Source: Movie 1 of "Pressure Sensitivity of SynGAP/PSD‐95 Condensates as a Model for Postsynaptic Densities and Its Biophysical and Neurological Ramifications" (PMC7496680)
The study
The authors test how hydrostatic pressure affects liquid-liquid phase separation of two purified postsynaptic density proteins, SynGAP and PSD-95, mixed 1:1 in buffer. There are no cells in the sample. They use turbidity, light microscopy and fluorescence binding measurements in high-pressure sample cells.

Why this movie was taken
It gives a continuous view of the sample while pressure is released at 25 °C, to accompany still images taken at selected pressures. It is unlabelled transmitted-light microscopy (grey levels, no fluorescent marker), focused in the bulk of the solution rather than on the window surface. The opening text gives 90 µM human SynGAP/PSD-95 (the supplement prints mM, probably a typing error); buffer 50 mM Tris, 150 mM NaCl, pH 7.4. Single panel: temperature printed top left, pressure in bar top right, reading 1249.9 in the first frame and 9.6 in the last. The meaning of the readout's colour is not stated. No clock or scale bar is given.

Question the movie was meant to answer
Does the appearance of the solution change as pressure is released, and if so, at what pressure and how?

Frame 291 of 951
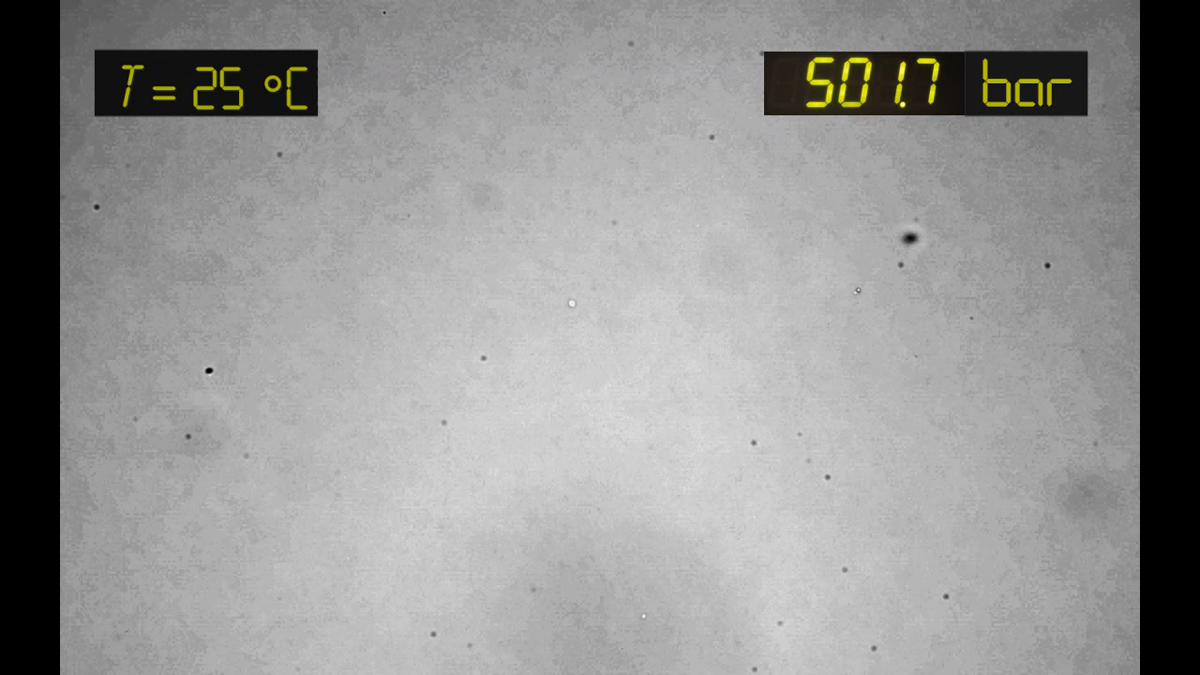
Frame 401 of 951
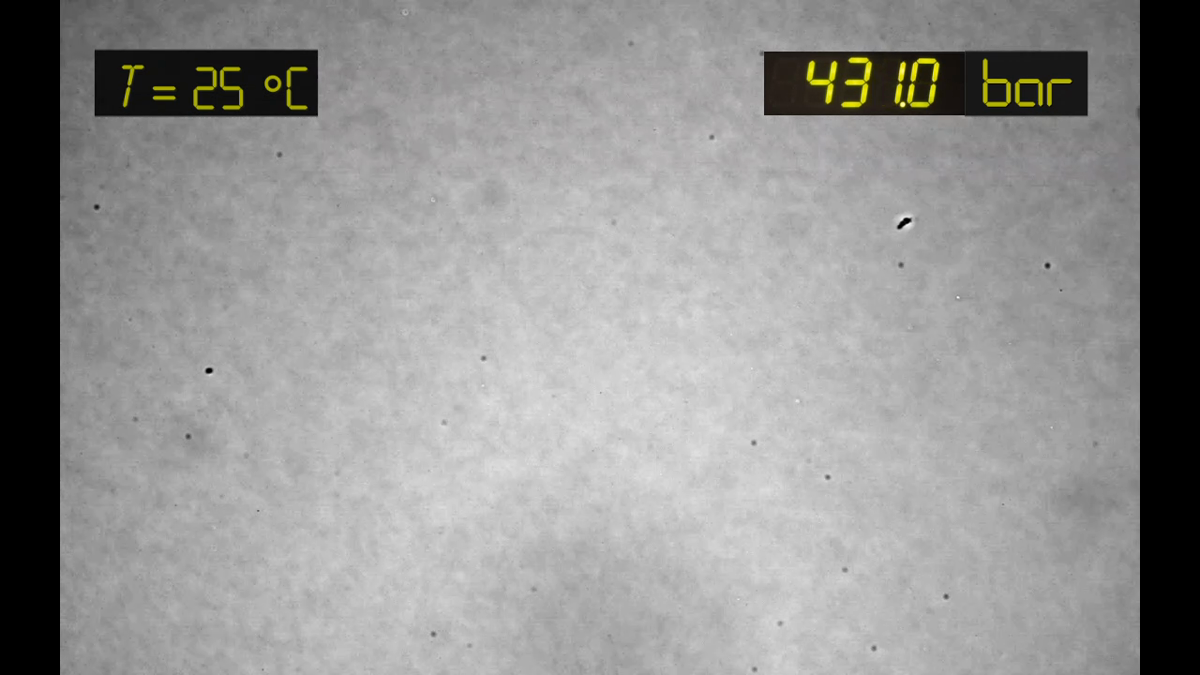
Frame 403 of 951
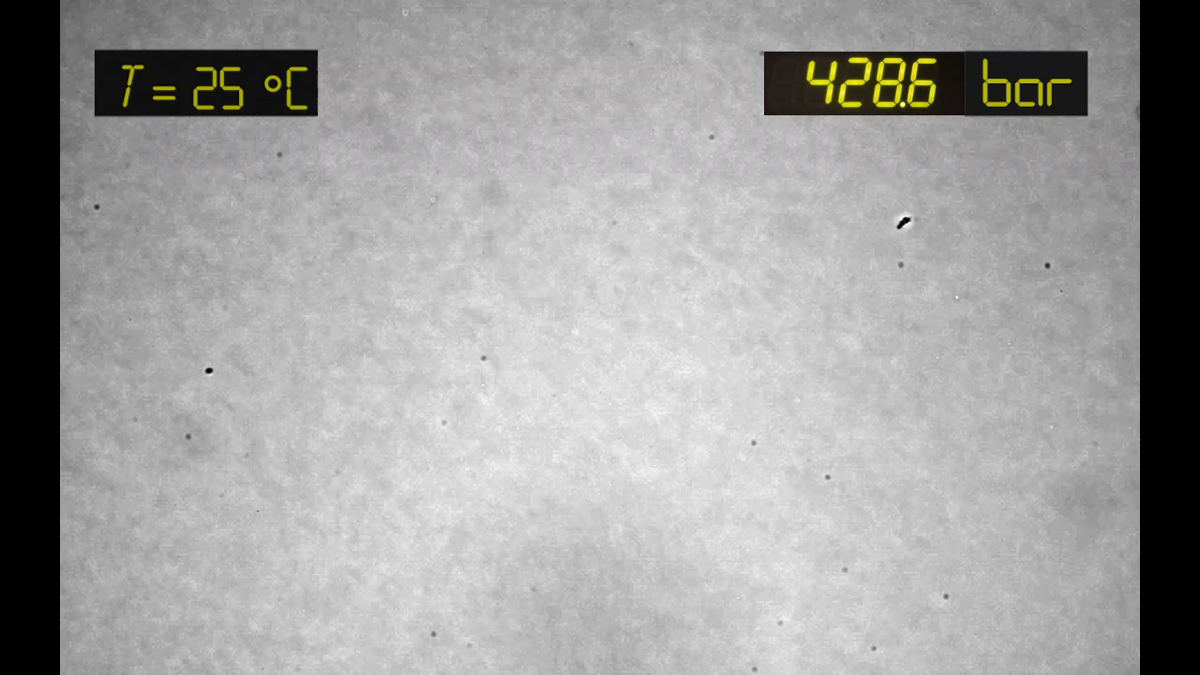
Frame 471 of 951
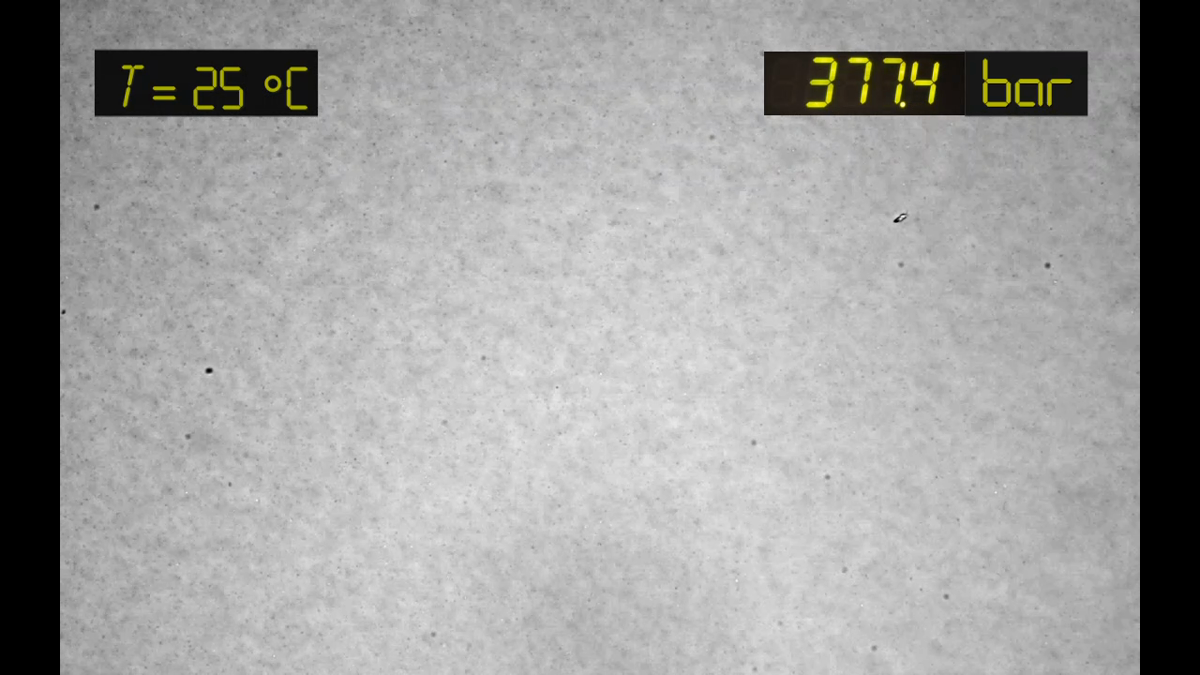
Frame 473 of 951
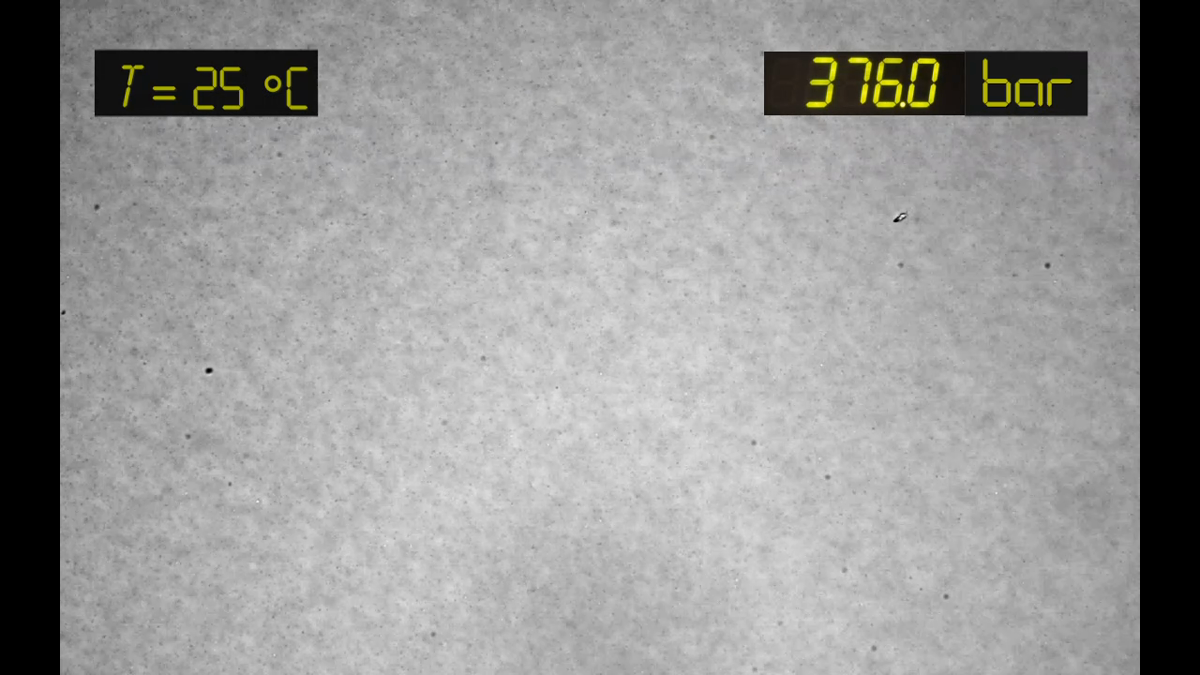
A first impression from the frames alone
SynGAP/PSD-95 condensation switches on within a few hundred bar, a low pressure for a protein system. Seen: the mixture is clear from 1249.9 to about 500 bar, cloudy by about 430, dotted with multiplying bodies from about 410 to 400, and crowded by 267 bar. Established: most folded proteins unfold only at kilobar pressures. Inference: pressure is acting on weak multivalent contacts and their hydration or packing voids, not on folding, so the dispersed state occupies less volume. The onset equals about 4 km of seawater, so an unprotected scaffold like this could fail within the range of deep-sea life. The readout gives an onset on release only.

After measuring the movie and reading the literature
Releasing pressure lets synapse proteins form droplets
In the one movie available, as pressure on a mixture of two purified synapse proteins falls through about 500 to 270 bar, the clear liquid first turns hazy and then fills with tiny droplets, which is what the paper itself reports.

Several tests the claim needs cannot be run: there is one movie, showing one pressure release, with no clock, hold, compression run or protein-free control. What follows describes that single event.

SynGAP and PSD-95 are abundant partners beneath excitatory synapses, and the purified pair separates into protein-rich droplets. The first reader saw clear liquid above about 500 bar, haze by 430, dots at about 400 and crowding by 267.

The pixels bear this out. I read the pressure display and scaled texture by the contrast of eight specks fixed on the window, which should not respond to protein. Haze doubles at 486-506 bar and resolved dots double at 446-456 bar in all four quadrants. By 410 bar, 122 of 144 tiles hold more dots than at any time above 680 bar; by 365 bar, all 144 do. Fine contrast rises twelvefold by 276 bar, gradually, so 'switches on' overstates it.

Some measurements went the other way. My first estimate put faint haze at 576 bar, but frames at 1065-957 bar are about as hazy as those at 620-550 bar, so nothing above about 550 bar is secure. A drop in dots near 385 bar is mostly a contrast change, since the specks fade equally.

The best explanation is phase separation on decompression. The paper's turbidity falls on compression and returns on release, which means that pressure favours the smaller-volume, dispersed state. Unfolding is an unlikely cause, though untested: the pair still binds at 2000 bar, with Kd 1.72 to 2.17 µM. The same result qualifies the reader's wording, since single contacts barely weaken. The authors therefore invoke voids in the multi-molecule network, from a rough model. The movie itself shows no cause.

None of this is new. The source paper, PMC7496680, states the pressure sensitivity, the contrast with unfolding, the void idea and the deep-sea implication, and Figures 3-5 plot or show it. Antibody and crystallin droplets behave similarly. Only the frame-by-frame onset curve is added here.

Small points remain. The movie is at 90 µM although the text gives 50 µM for all pressure microscopy; the printed supplement correctly reads µM. Its clear dots appear some 150 bar below the 600 bar given for stills; delayed nucleation, buffer, concentration or visibility could each explain that. At 37 °C some droplets persist at 1500 bar, so no single deep-sea failure depth follows.

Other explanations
1. Focus, lamp or gain change. For: brightness jumps, gain dip near 385 bar. Against: window-speck contrast is similar at 816 and 276 bar (0.39, 0.42) while fine texture rises about 12-fold and dots about 100-fold, in 4 of 4 quadrants at the same pressure within about 20 bar. Specks test the window plane; bulk focus is not independently tested. Likelihood 0.02 as main cause, but it can account for the weak haze above about 550 bar.
2. Gas bubbles on decompression. For: pressure is falling; no protein-free control. Against: bodies appear at hundreds of bar, where gas stays dissolved (established knowledge), in a hydrostatic cell; the dots match the paper's droplets. Likelihood <0.01.
3. Refolding of pressure-unfolded protein. For: folding not measured. Against: FRET binding persists at 2000 bar; analogous globulin droplets dissolve at about 400 bar while the protein keeps its fold to about 6 kbar. Likelihood 0.07.
4. Delayed nucleation lowers the visible onset. For: hysteresis in the paper; stills at a stated 50 µM show droplets at 600 bar, the movie's dots double only at about 450 bar. Against: buffer, concentration and detection differ; no clock or hold. Likelihood 0.4 as a contributor, not an alternative.

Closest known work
Nearest: PMC7496680 (source, opened in full): same observation and same interpretation; what is left as new is only the frame-by-frame onset curve.
PMC9544093 (opened at passages): gamma-globulin/PEG droplets dissolve by about 400 bar at 20 °C, pairwise binding barely changes, fold kept to about 6 kbar, voids invoked. Same kind; different protein.
PMC7566631 (opened at passages): gamma-D-crystallin droplets switched by pressure jumps in 1-4 s, diffusion-limited nucleation and growth, no unfolding seen. Same kind; different protein, and kinetics are measured.

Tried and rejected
- Haze onset at 576 (or 642) bar and dot onset at 467 bar: withdrawn as firm values, because earlier frames at 1065-957 bar are as hazy and noisy.
- Apparent droplet loss near 391-385 bar: mostly a contrast change.
- Release rate from display updates: unusable; the display differs at every kept frame sampled and there is no clock.
- Dot counts after static-pattern subtraction: false peaks at frames 191-227; replaced.
- Literature searches returned no separate open report of this protein pair under pressure.

